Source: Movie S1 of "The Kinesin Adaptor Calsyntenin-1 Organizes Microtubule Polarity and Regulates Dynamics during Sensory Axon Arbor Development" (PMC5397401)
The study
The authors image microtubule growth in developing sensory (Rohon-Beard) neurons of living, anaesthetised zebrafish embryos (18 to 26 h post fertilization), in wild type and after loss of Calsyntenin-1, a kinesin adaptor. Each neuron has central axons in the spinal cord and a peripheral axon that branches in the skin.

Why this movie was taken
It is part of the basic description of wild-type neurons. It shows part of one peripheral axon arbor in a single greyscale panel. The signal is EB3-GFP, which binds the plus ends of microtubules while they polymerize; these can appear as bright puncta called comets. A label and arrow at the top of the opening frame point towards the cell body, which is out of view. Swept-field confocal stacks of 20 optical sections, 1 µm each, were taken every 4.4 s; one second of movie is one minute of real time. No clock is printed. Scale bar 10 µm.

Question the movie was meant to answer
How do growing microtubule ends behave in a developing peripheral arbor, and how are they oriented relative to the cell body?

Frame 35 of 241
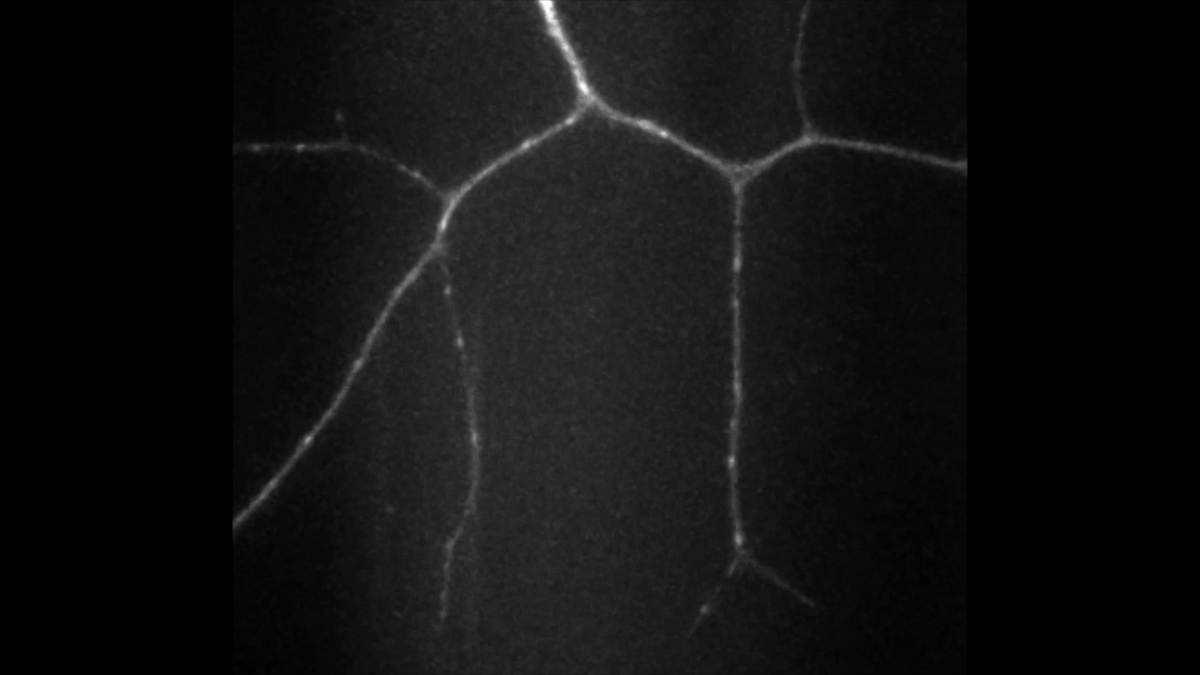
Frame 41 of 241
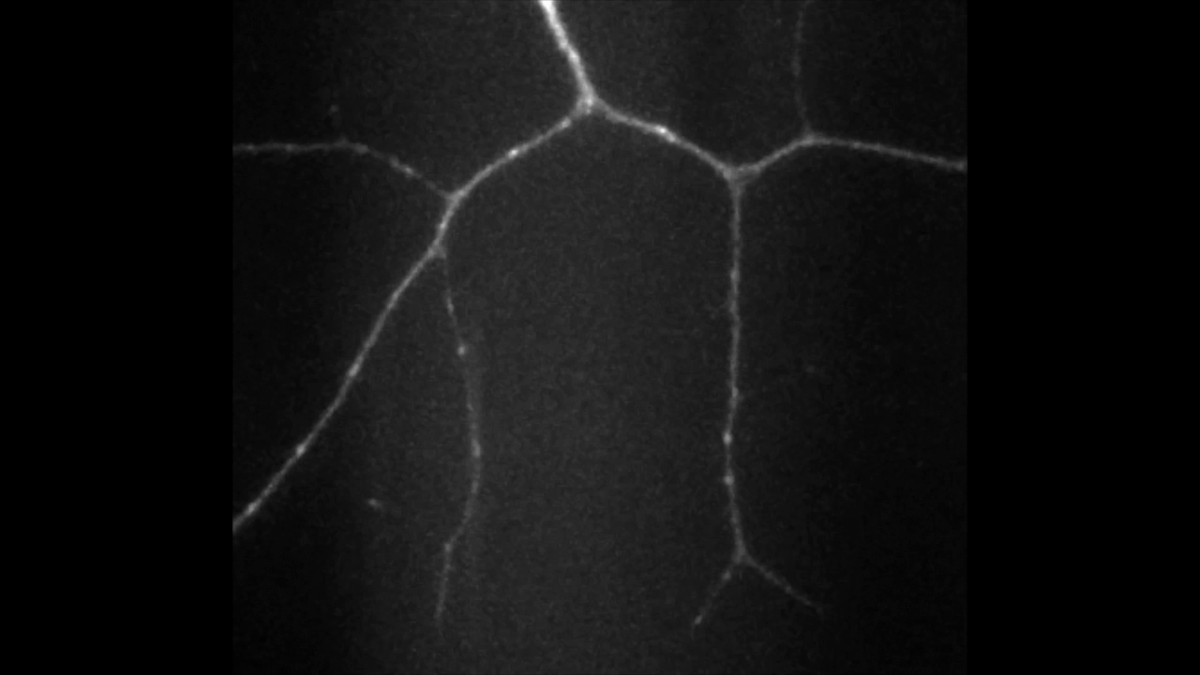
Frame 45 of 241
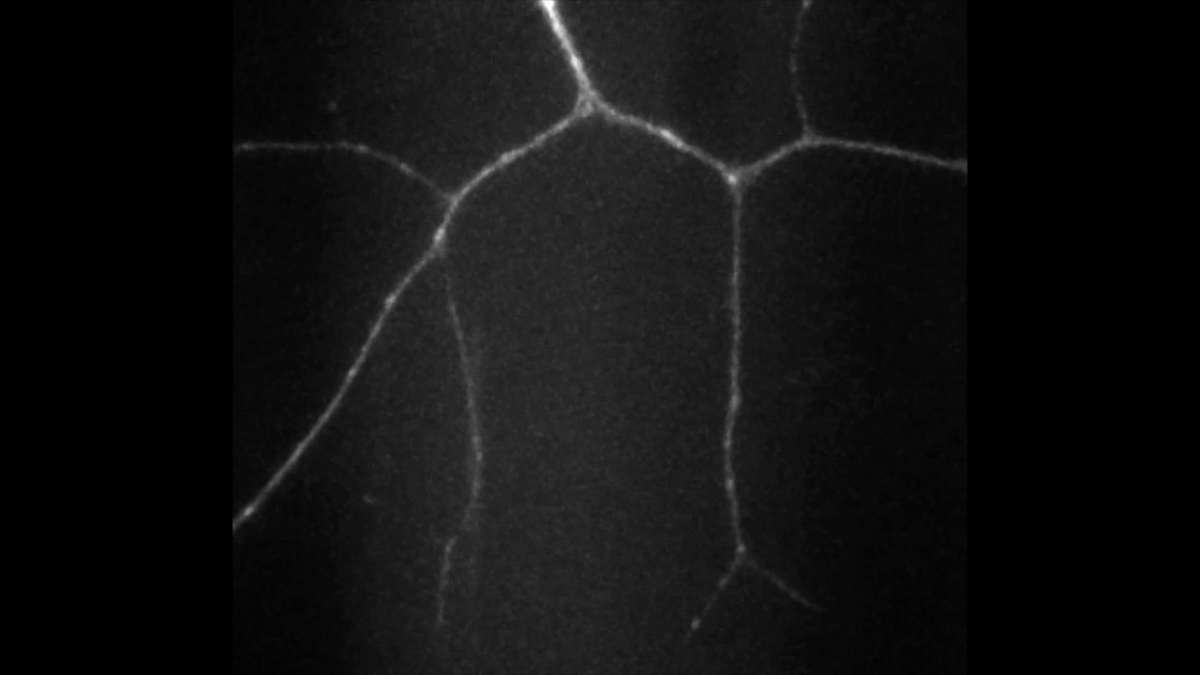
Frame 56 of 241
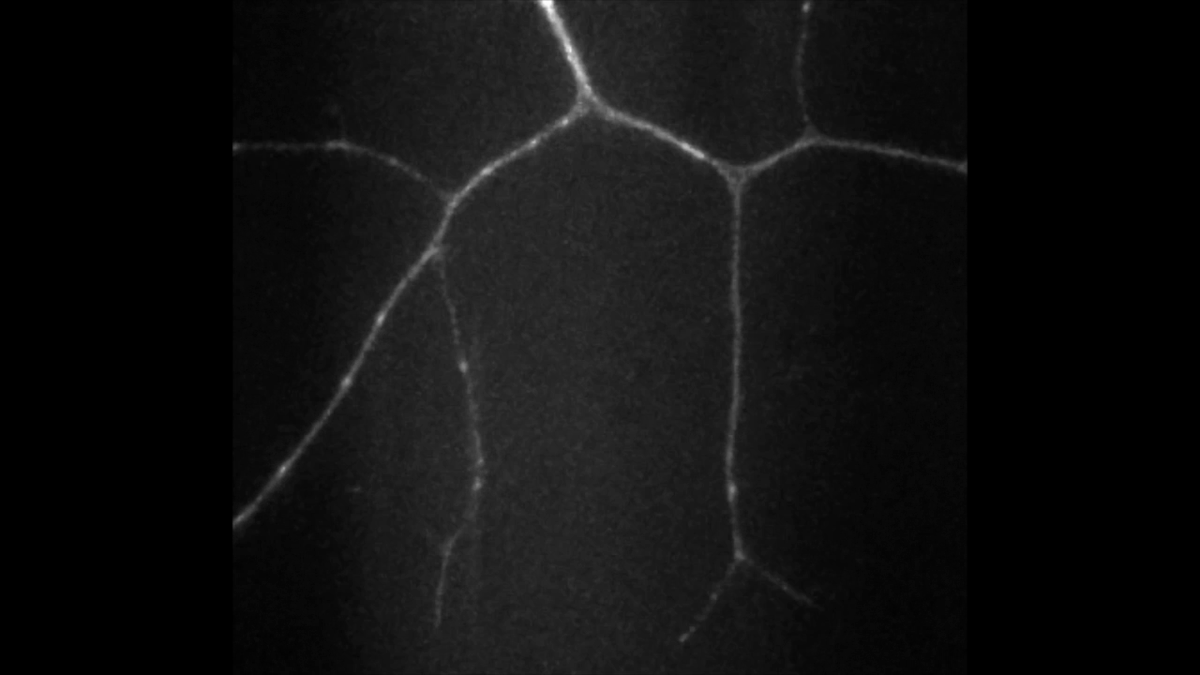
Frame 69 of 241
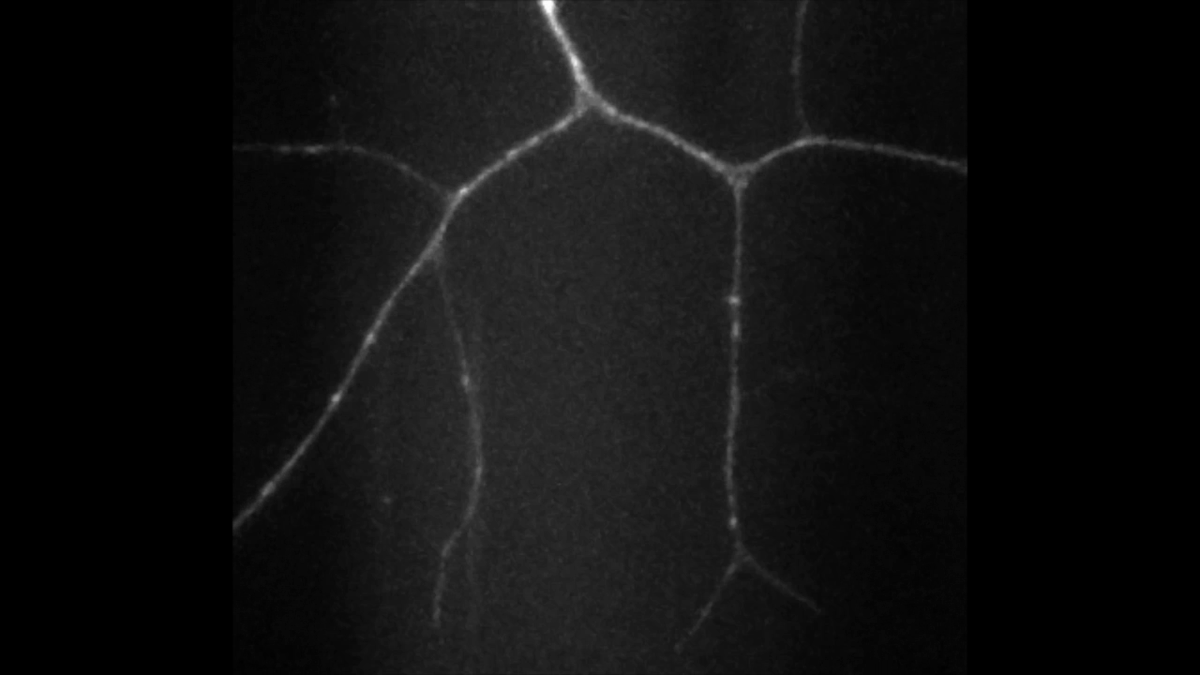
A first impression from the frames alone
Growing microtubule ends repeatedly run along a neurite almost too faint to see. Seen: EB3-GFP puncta appear near the same place about four times (from about frames 33, 65, 90 and 122) and move away from the thin process each time. A faint connecting line shows at times, for example near frames 76-83. A last weak spot may appear near frame 173; none is clear afterwards in the sampled frames. The runs' path also seems to shift slightly toward the cell body. Inference: a very fine branch already holds polymerizing microtubules while its shaft carries too little EB3-GFP to see. If so, arbors outlined by EB3 alone miss their finest branches. The late quiet could mean the branch stops being supplied or leaves the stack.

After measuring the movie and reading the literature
Microtubule tips run repeatedly inside barely visible branches
In one living fish sensory neuron, two side branches so faint that they are easily missed each showed four outward runs of growing microtubule ends, and all six runs whose start could be tested began part-way along the branch rather than at its base.

What cannot be tested here comes first: there is no membrane marker, z-stack or label for the microtubule shaft, and the evidence comes from two faint branches of one neuron.

The first reader noticed bright specks moving beside a thin process. They are real: four outward runs, 5 to 21 noise units above background, with an empty control path. Averaging reveals a faint line joining them to the bend in all four quarters of the movie, carrying 6-9% of the signal of the neighbouring terminal. A second faint branch also shows four runs. All eight move outward at 1.8-4.7 µm/min, near or below the reported 4.40 µm/min. Growing microtubule ends in fine branches is the best reading.

What adds something is where the runs begin. In the finding's branch, none of 61 active stacks has a spot in the proximal 1.3-4.5 µm, although artificial spots there were recovered 119 times in 120. Traced backward, six of six testable runs across the two branches fall to noise, while traced forward they stand at 7 to 13 noise units. The first run of each branch starts too early in the record to test, and the upper-left one may well have entered from the base. Two isolated peaks in that branch, and two weak late ones in the other, also speak for occasional entry. In the bright terminals most comets start at the branch point, about 6 of 7 by eye.

So growth probably restarts inside these branches. Whether one microtubule shrinks and is rescued, or several seeds take turns, is open. Shrinkage is invisible with EB3; a few stacks show two peaks (4 and 2 of 100); and non-overlap could arise by chance in 5-11% of cases over the full record.

The late quiet is not explained by loss of the branch base, which persists. The path does move about 2 µm toward the cell body, and the bend's own movement does not account for it. The two other movies show no clear repeat, but both are loss-of-function.

The source paper already reports comets invading faint, membrane-marked filopodia, and a later paper from the laboratory counted comets in nascent branches, with a kymograph I could not view. The core is therefore a new case of a known kind; the repeated internal start is what I did not find described. A membrane channel with a lattice label would decide the mechanism.

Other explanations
(1) Comets enter from the parent but are dim or hidden by depth in the proximal stretch. For: equally bright comets were tested, dimmer ones (below 5 sd) were not; two late weak peaks occur at 3-4 µm (frames 177, 182), and in the upper-left branch isolated peaks (103, 167) and a first run already at 2.3 µm. Against: a check. About 20%. (2) Several seeds or local nucleation inside the branch rather than one rescued microtubule: EB3 cannot separate these; about 30%. (3) Vesicles, autofluorescent skin particles or another cell. Against: 8 of 8 runs outward along lines ending on the arbor. About 5%. (4) Codec, stripe or noise artefact. Against: control path empty, injection and background tests. Under 2%. (5) Drift. Against: bases move under 1 µm over the runs, spots move 1-4 µm and restart. Under 1%. Late quiet: loss of dynamic ends favoured over retraction of the base; distal depth change is not excluded, and bleaching is minor (bright axon 69 to 53 grey levels).

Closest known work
Nearest: PMC9596160 (KLC4, same laboratory, opened in passages including the Figure 10 legend; the image could not be viewed): EB3-GFP comets in nascent RB branches under 10 µm with a membrane marker, frequency and a representative kymograph. Same neuron, probe and structure; origin and repeat pattern are not mentioned in the passages read, but the kymograph might show them. PMC5397401 (source, opened): comets in faint, membrane-confirmed filopodia; no internal restart described. PMC9550224 (opened in passages): axonal microtubules in Drosophila cycle through growth, catastrophe and rescue, with EB1 marking growth only; main axon, not fine branches. PMC8899016 (opened in passages): plus-tip entry into filopodia is required for branch maturation; cultured mouse neurons. PMC4962100 (only the search opening seen): rescue and catastrophe in human neuron axons. Left as new: repeated internal starts without visible entry, in 2 faint branches of 1 neuron.

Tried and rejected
Per-stack registration was noisy because moving comets pulled it, so raw coordinates are used (about 0.5-1 µm uncertainty). Two other faint patches gave no directed runs. The Movie 2 kymograph in a check was built from wrongly de-duplicated frames and was redone in a check. Retraction of the branch base as cause of the late quiet was not supported. Drift of the bend as cause of the path shift was tested and rejected. Non-overlap as proof of a single microtubule was dropped.

